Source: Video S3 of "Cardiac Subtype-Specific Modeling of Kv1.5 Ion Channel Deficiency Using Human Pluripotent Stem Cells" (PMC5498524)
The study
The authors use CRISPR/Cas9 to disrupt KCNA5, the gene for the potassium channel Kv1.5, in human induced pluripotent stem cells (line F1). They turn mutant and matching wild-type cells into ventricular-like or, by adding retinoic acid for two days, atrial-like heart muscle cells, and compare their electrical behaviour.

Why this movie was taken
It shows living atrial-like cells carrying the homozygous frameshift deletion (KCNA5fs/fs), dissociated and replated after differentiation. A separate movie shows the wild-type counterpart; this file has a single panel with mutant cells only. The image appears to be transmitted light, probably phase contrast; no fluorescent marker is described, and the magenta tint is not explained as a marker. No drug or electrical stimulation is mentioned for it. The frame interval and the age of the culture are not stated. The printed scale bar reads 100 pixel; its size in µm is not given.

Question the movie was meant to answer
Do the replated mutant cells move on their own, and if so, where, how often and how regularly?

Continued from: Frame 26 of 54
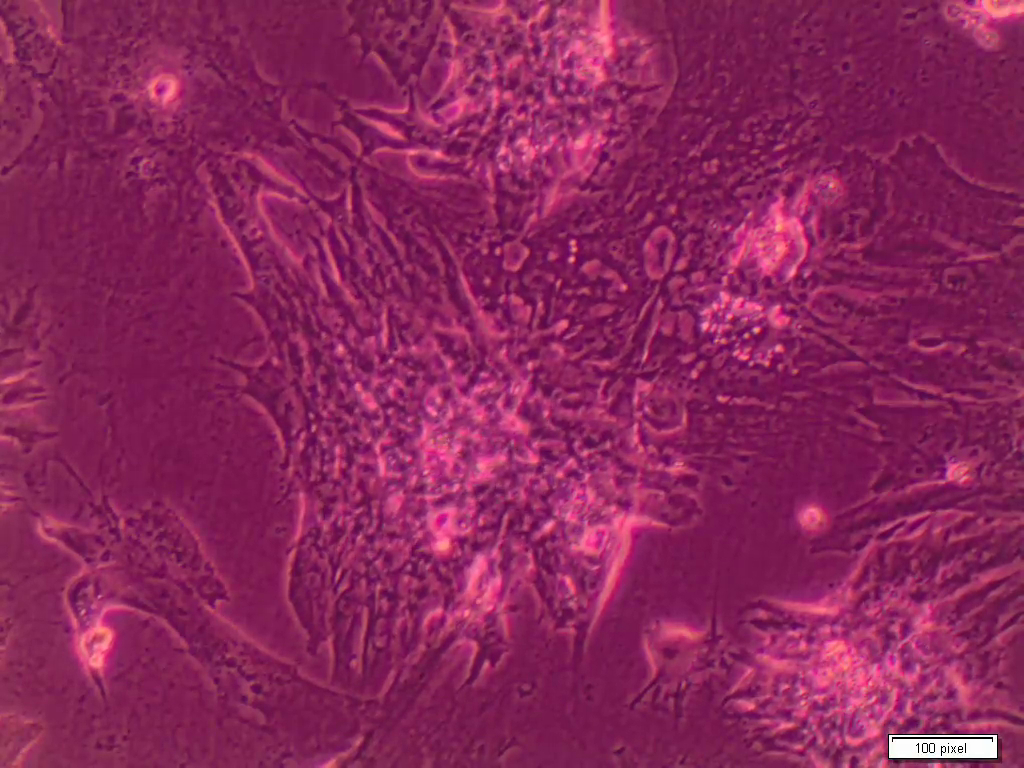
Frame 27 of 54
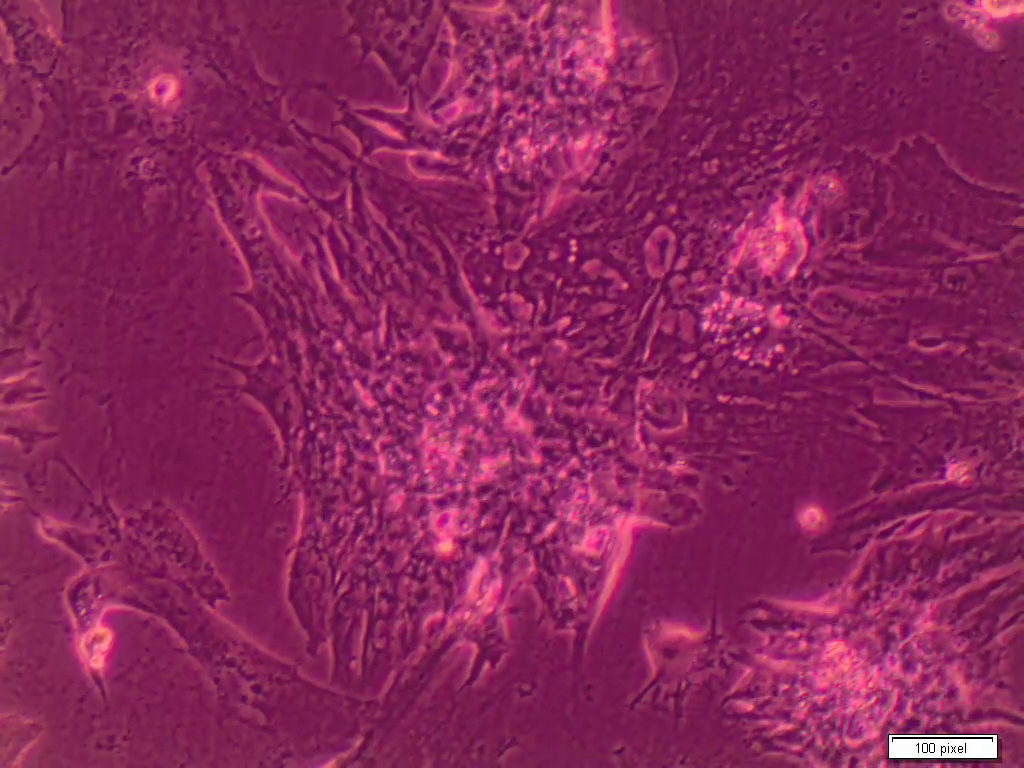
The central patch relaxes fastest in this step, dropping from about three quarters to under a third of its peak shortening. Cells along the upper border of the thick core move up and away from it, the bright body in the lower core moves down and outward, and the refractile cells by the taut edge ease back toward that edge. The upper and lower-right clusters recoil with it, each away from its own middle. The rounded cells on bare substrate stay put, so stage drift is excluded.

Calcium has probably fallen far enough for many cross-bridges to detach together, letting the anchored, stretched cells spring back. This completes the evidence for a second beat. Half of the shortening is gone about six frame steps after the onset, much as in the first beat, so these KCNA5fs/fs clusters complete repeated, synchronous and spontaneous twitches with similar phases. Two cycles do not establish regularity, and the role of Kv1.5 remains untested.

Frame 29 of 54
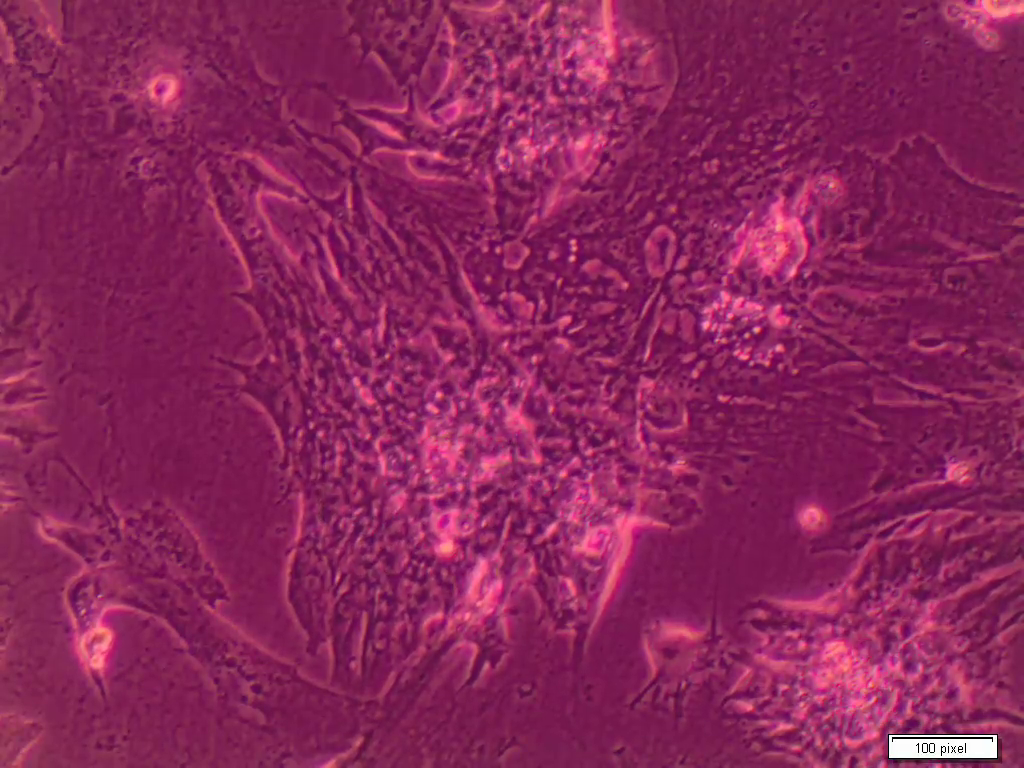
The central patch finishes most of its second relaxation and settles toward rest. Over these two frame steps its remaining shortening falls from about a third of the peak to less than a tenth, as the thin cells along the upper border, the bright body in the lower core and the refractile cells beside the taut edge drift the last part of the way outward. The upper and lower-right clusters settle in the same way.

Most cross-bridges have probably detached as calcium fell, leaving the anchored cells near their resting length. The recoil is fast at first and then tails off, which fits a declining calcium signal and a viscous, elastic tissue coming to rest. The first beat also went quiet after about eight frame steps, so the two cycles look similar in length. A third pull would test whether the interval repeats; this pause alone says nothing about losing Kv1.5.

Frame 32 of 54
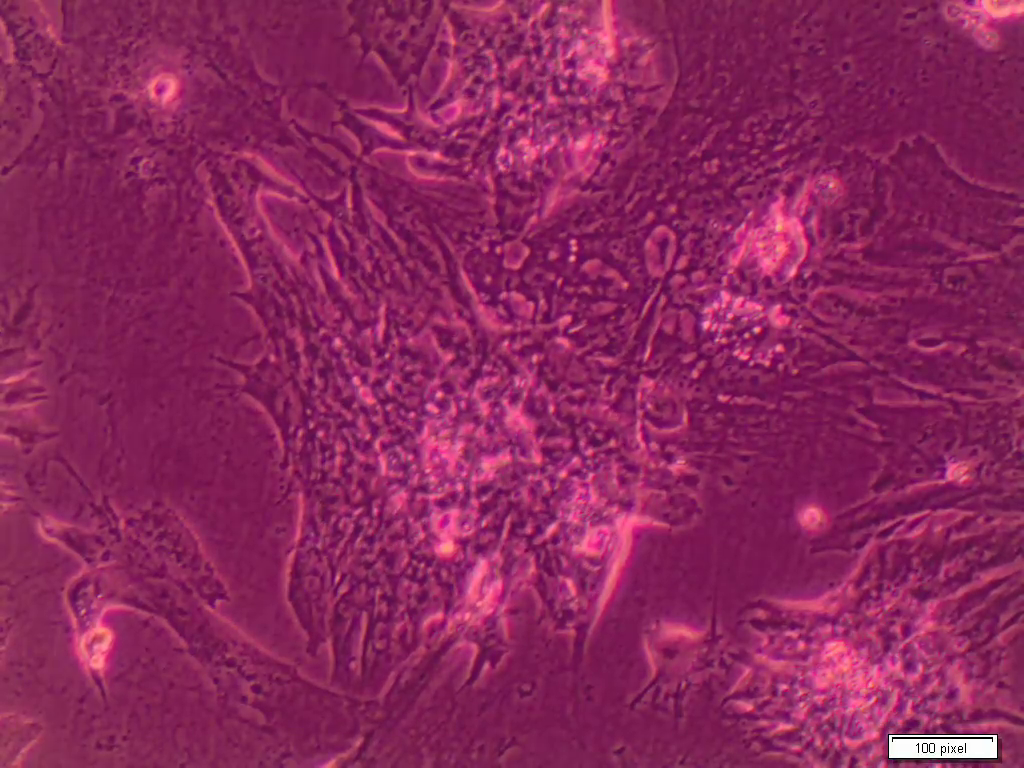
The central patch is at rest between contractions. Through these three frame steps the bright body in the lower core, the thin cells along the upper border and the refractile cells beside the taut edge keep their positions, and the thick core's texture varies only within flicker. The upper and lower-right clusters remain still too.

This supports the reading that the second twitch had essentially finished by frame 29, since no further outward recoil follows. Calcium is probably low and few cross-bridges are pulling, while the membrane may be drifting back toward threshold, which these images cannot show. The patch is now 11 frame steps past its second onset, so continued quiet matches the long pause after the first beat. If the roughly 19-step interval repeats, the next pull should come near frame 40; a clearly earlier or later one would point to irregular timing. Nothing here tests the loss of Kv1.5.

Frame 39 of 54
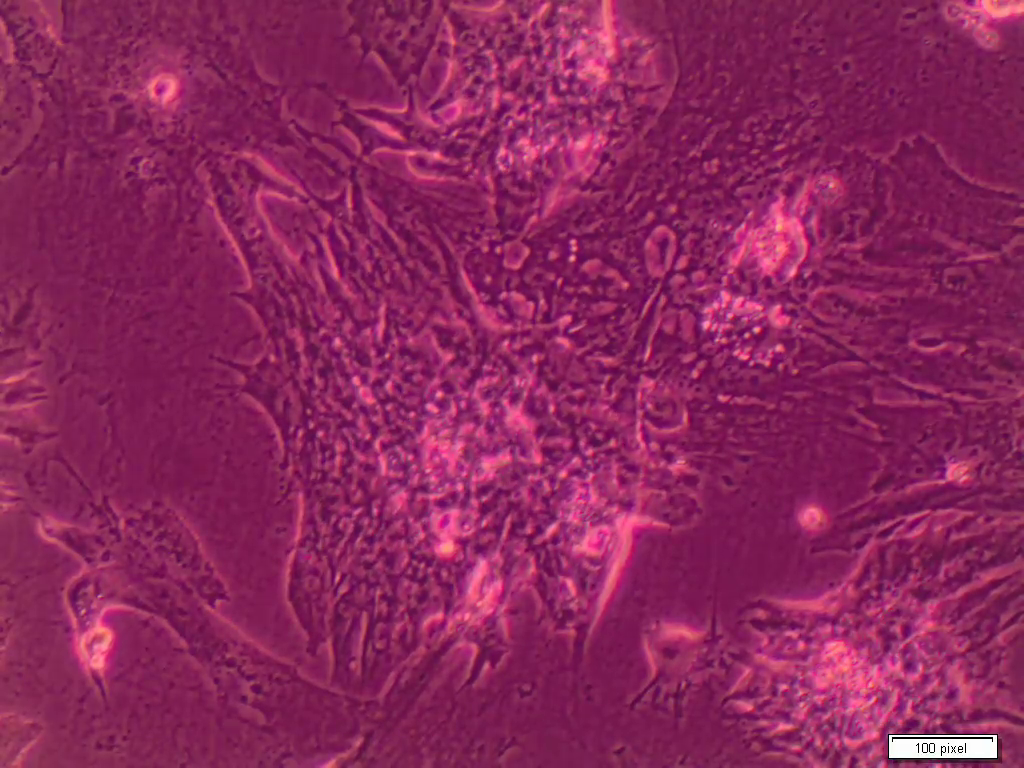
The central patch stays at rest through frame 39, with no third contraction yet. The bright body in the lower core, the thin cells along the upper border and the refractile cells beside the taut edge keep their positions. The spiky cell anchored at the patch's left margin is not tugged, and the upper and lower-right clusters remain still.

The patch is now 18 frame steps past its second onset and has not fired early, so the roughly 19-step interval can still repeat. Calcium is probably low, with few cross-bridges pulling, while the membrane may be moving toward threshold unseen. The two rests also look similar so far, each lasting about a dozen steps after recoil, which fits slow, well-separated beats better than erratic twitching. A pull in the next frame or two would support regularity, whereas a longer silence would point to variable timing. Neither would show what losing Kv1.5 does.

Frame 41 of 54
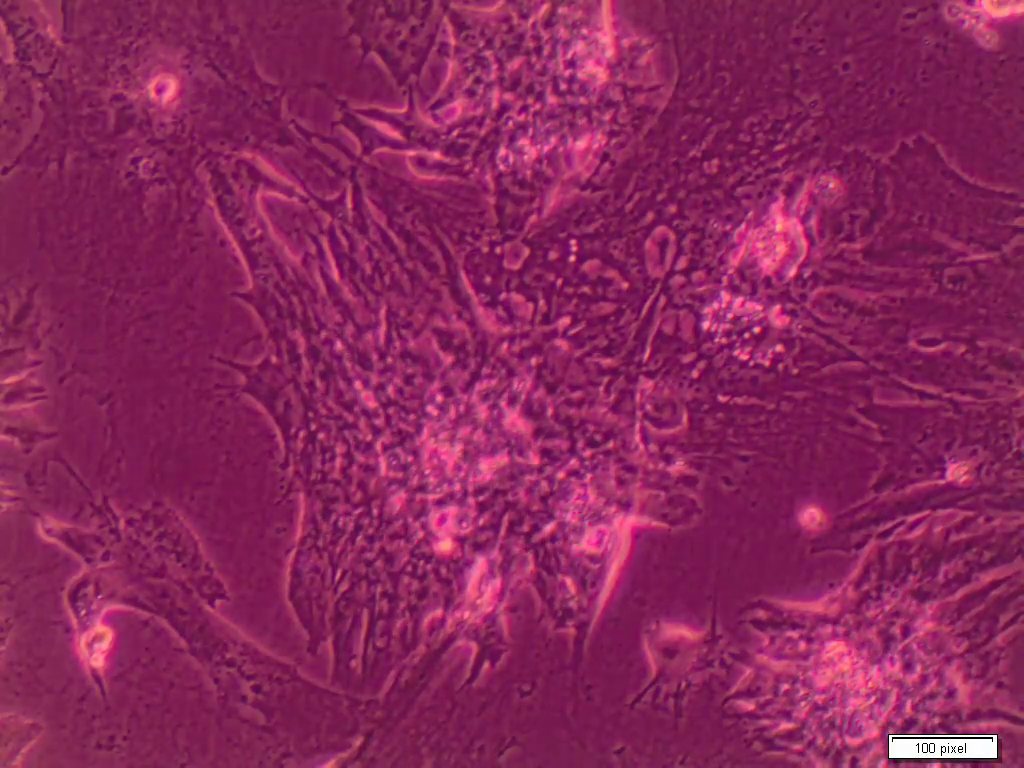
The central patch starts a third contraction between frames 40 and 41, having stayed at rest through frame 40, and the neighbouring clusters start with it. The lower part of the patch, the lower-right cluster and the small refractile group at the lower left have already made about half of their shortening. The upper part of the patch has made little more than a quarter, and the upper cluster less than a fifth. This is the same order as in frame 21.

Without any described stimulus, the membrane has probably reached threshold again, and calcium release has re-engaged myosin. A repeated lower-to-upper order suggests that each impulse arrives from the lower side, perhaps from the same pacemaking cells, although fixed differences in load could give the same order of motion. The onset comes about 20 frame steps after the second, so the prediction of a pull near frame 40 holds. Two similar intervals point to a fairly regular rhythm shared by these KCNA5fs/fs clusters; nothing here shows whether losing Kv1.5 alters the rate.

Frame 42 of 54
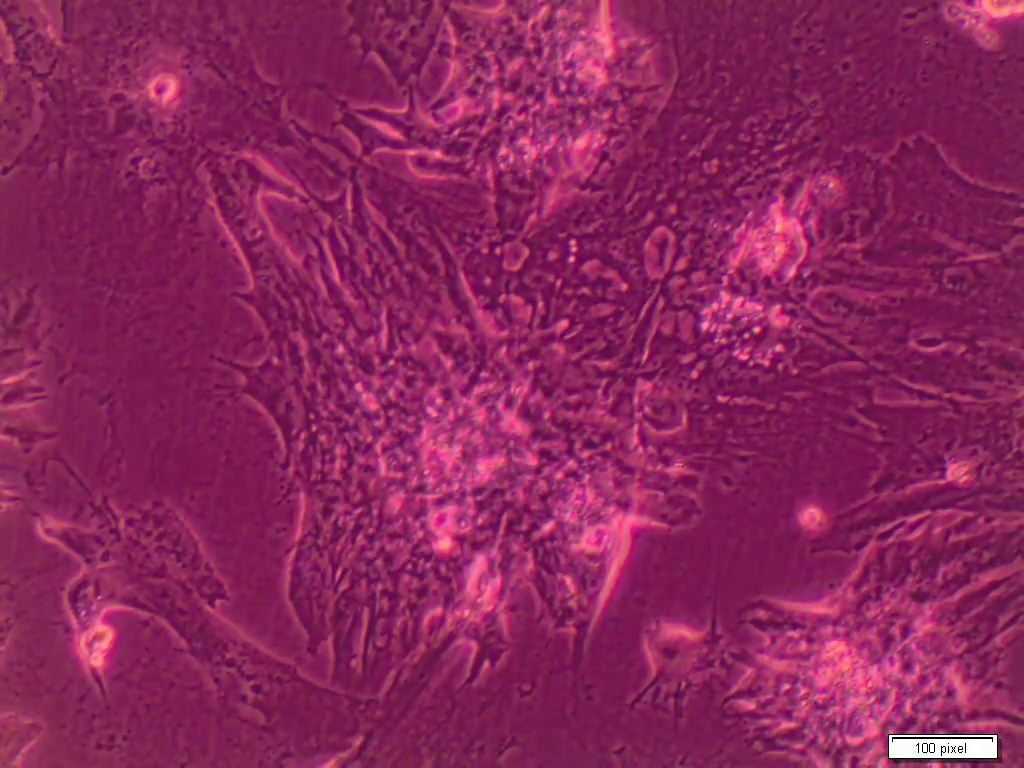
The central patch deepens its third contraction, going from about two fifths to four fifths of its full shortening in this step. Thin cells along the upper border of the thick core move clearly down toward it, and the bright body and the refractile cell beside the taut edge move further up and inward. The upper cluster, last to start, makes most of its shortening here, and the lower-right cluster is nearly fully drawn in. The core looks denser and brighter, as in frame 2, probably because it thickens as it shortens. The rounded cells on bare substrate stay put.

Calcium has probably risen enough for myosin to pull hard across coupled cells, stretching their anchored neighbours. Frame 41 caught the early part of the pull and this frame most of its rise, as frames 21 and 22 did before. The upper cluster has now lagged and then caught up in two beats, which supports a shared impulse with a constant route. The effect of losing Kv1.5 remains untested.

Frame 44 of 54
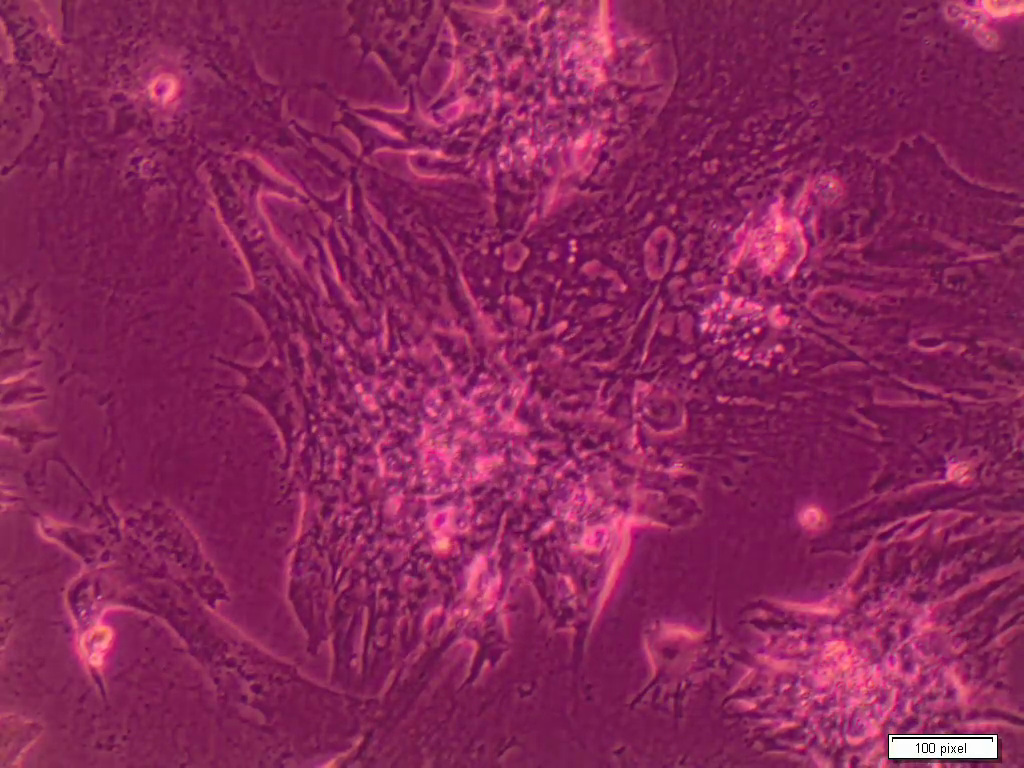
The central patch reaches the peak of its third contraction. Over these two frame steps the shortening completes its last fifth, with the upper border and the bright body in the lower core drawn slightly further inward, and the thick core again loses about 6% of its projected area. The upper and lower-right clusters reach their own peaks at about the same time, at roughly 5%.

Cross-bridges are probably pulling at full effect against the anchored rim while calcium is still raised. All three contractions have now reached nearly the same depth, in the patch and in both clusters, so no beat is noticeably weaker or missed. That argues against alternating strong and weak beats, or failed conduction into one cluster, over this short record. Recoil is still needed to complete this beat. Whether lost I_Kur lengthens the top of the contraction cannot be judged without the frame interval and wild-type cells.

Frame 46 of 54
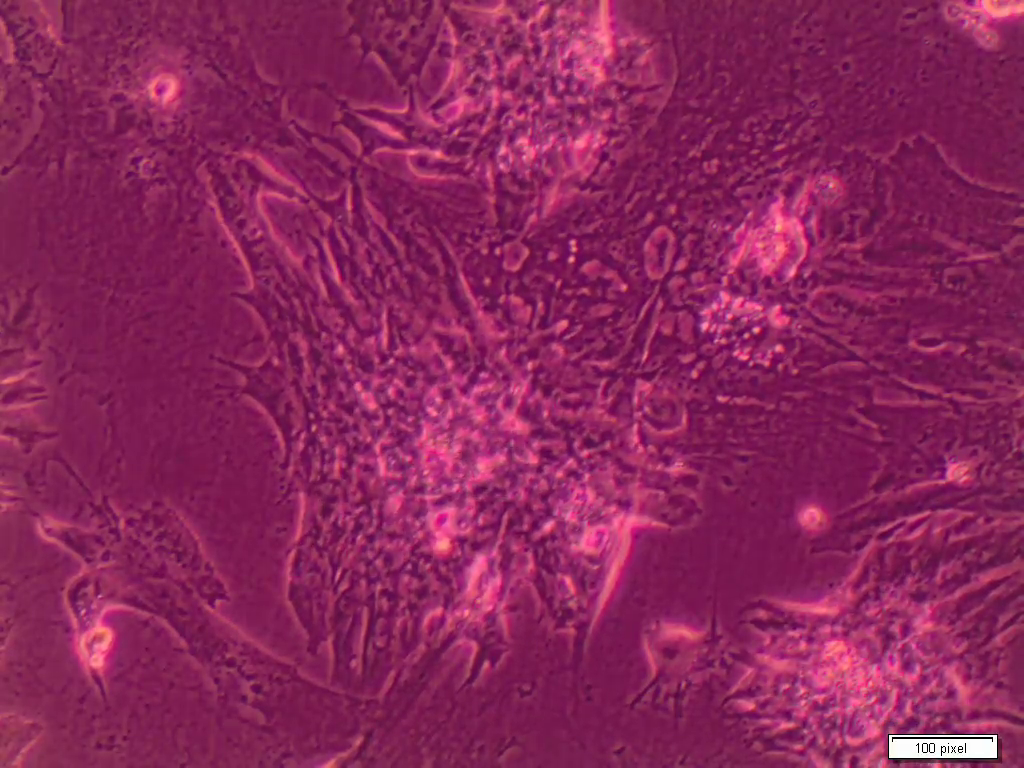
The central patch is loosening from its third contraction. It eases only slightly by frame 45 and has given back about a fifth of its shortening by frame 46, as cells along the upper border move up and the bright body in the lower core moves back outward. The upper and lower-right clusters loosen by the same fraction, while the small refractile group at the lower left is again already most of the way back.

Calcium is probably falling far enough for some cross-bridges to detach while much of the patch still bears tension. The loosening comes about five frame steps after the onset, as in the second beat. The right side of the patch again yields slightly before its upper and left sides, so the order of release, like the order of contraction, seems to be a stable property of this tissue. That fits a repeating sequence of contraction and release in these KCNA5fs/fs cells.

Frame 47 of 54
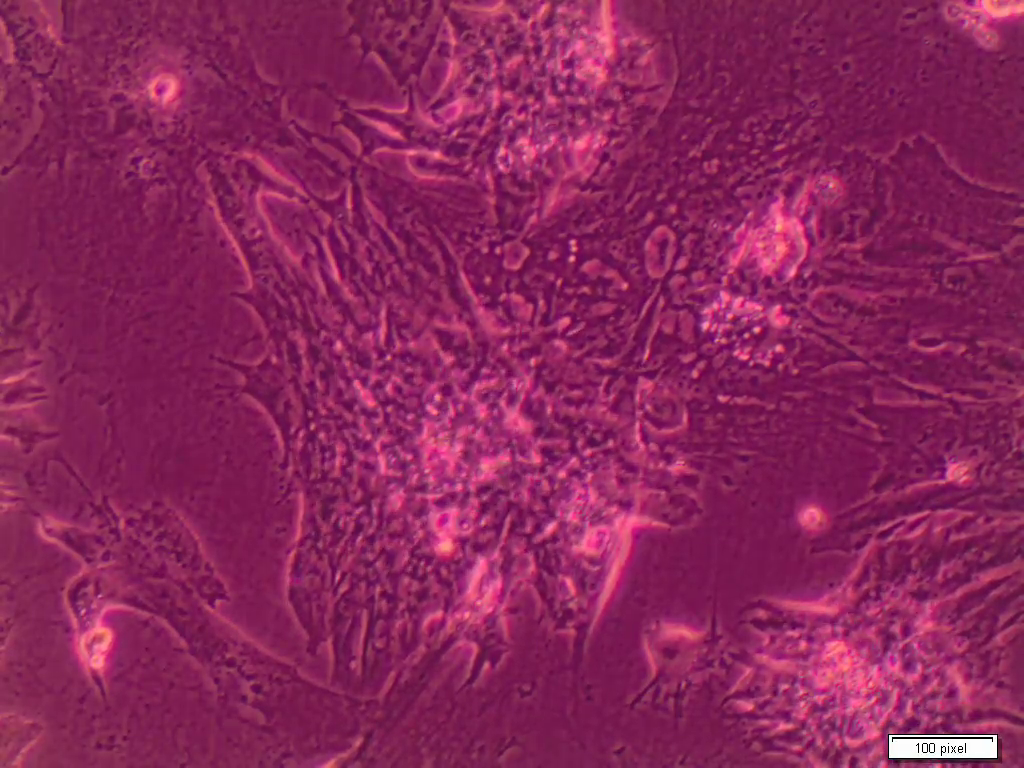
The central patch relaxes fastest in this step, dropping from four fifths to about a third of its peak shortening. Thin cells along the upper border of the thick core move up and away from it, the bright body in the lower core settles down and outward, and the refractile cell beside the taut edge eases back. The upper and lower-right clusters recoil together with the patch, each away from its own middle, while the rounded cells on bare substrate stay put.

Calcium has probably been cleared far enough for many cross-bridges to detach, letting the stretched, anchored cells pull the tissue back out. Half of the shortening is lost about six frame steps after the onset, as in the second beat. All the clusters release almost together although the upper one started late, so its twitch is slightly shorter. These KCNA5fs/fs cells therefore repeat the same contraction and release without any described stimulus. Whether losing Kv1.5 changes its duration remains untested.

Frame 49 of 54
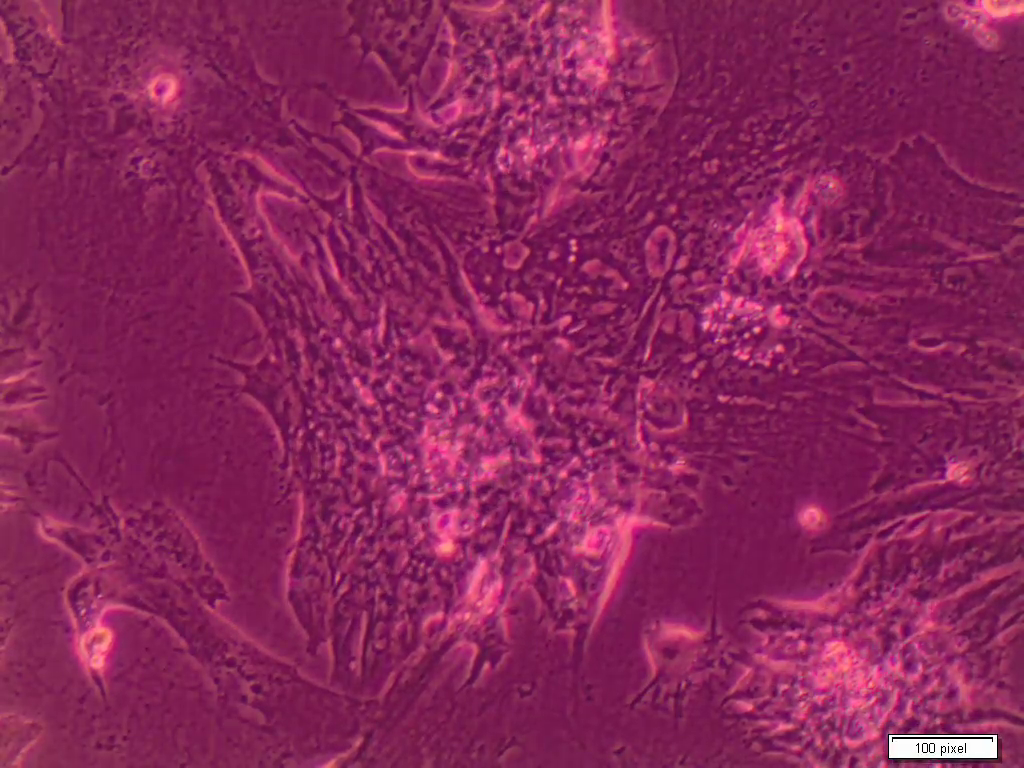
The central patch finishes its third relaxation and settles toward rest. Over these two frame steps its remaining shortening falls from about a third of the peak to less than a tenth, as thin cells along the upper border and the bright body in the lower core move the last part of the way outward. The upper and lower-right clusters settle in step with it.

Most cross-bridges have probably detached as calcium fell, leaving little tension on the anchored rim, and this completes a third beat. The patch is eight frame steps past its onset, and the second beat had reached the same point by this stage, so the cycles look alike in length as well as spacing. If the roughly 20-step interval holds, the next pull would fall near frames 60 to 61, after the movie ends. Continued quiet would therefore be expected, while an earlier twitch would argue against regularity. The effect of losing Kv1.5 remains untested.

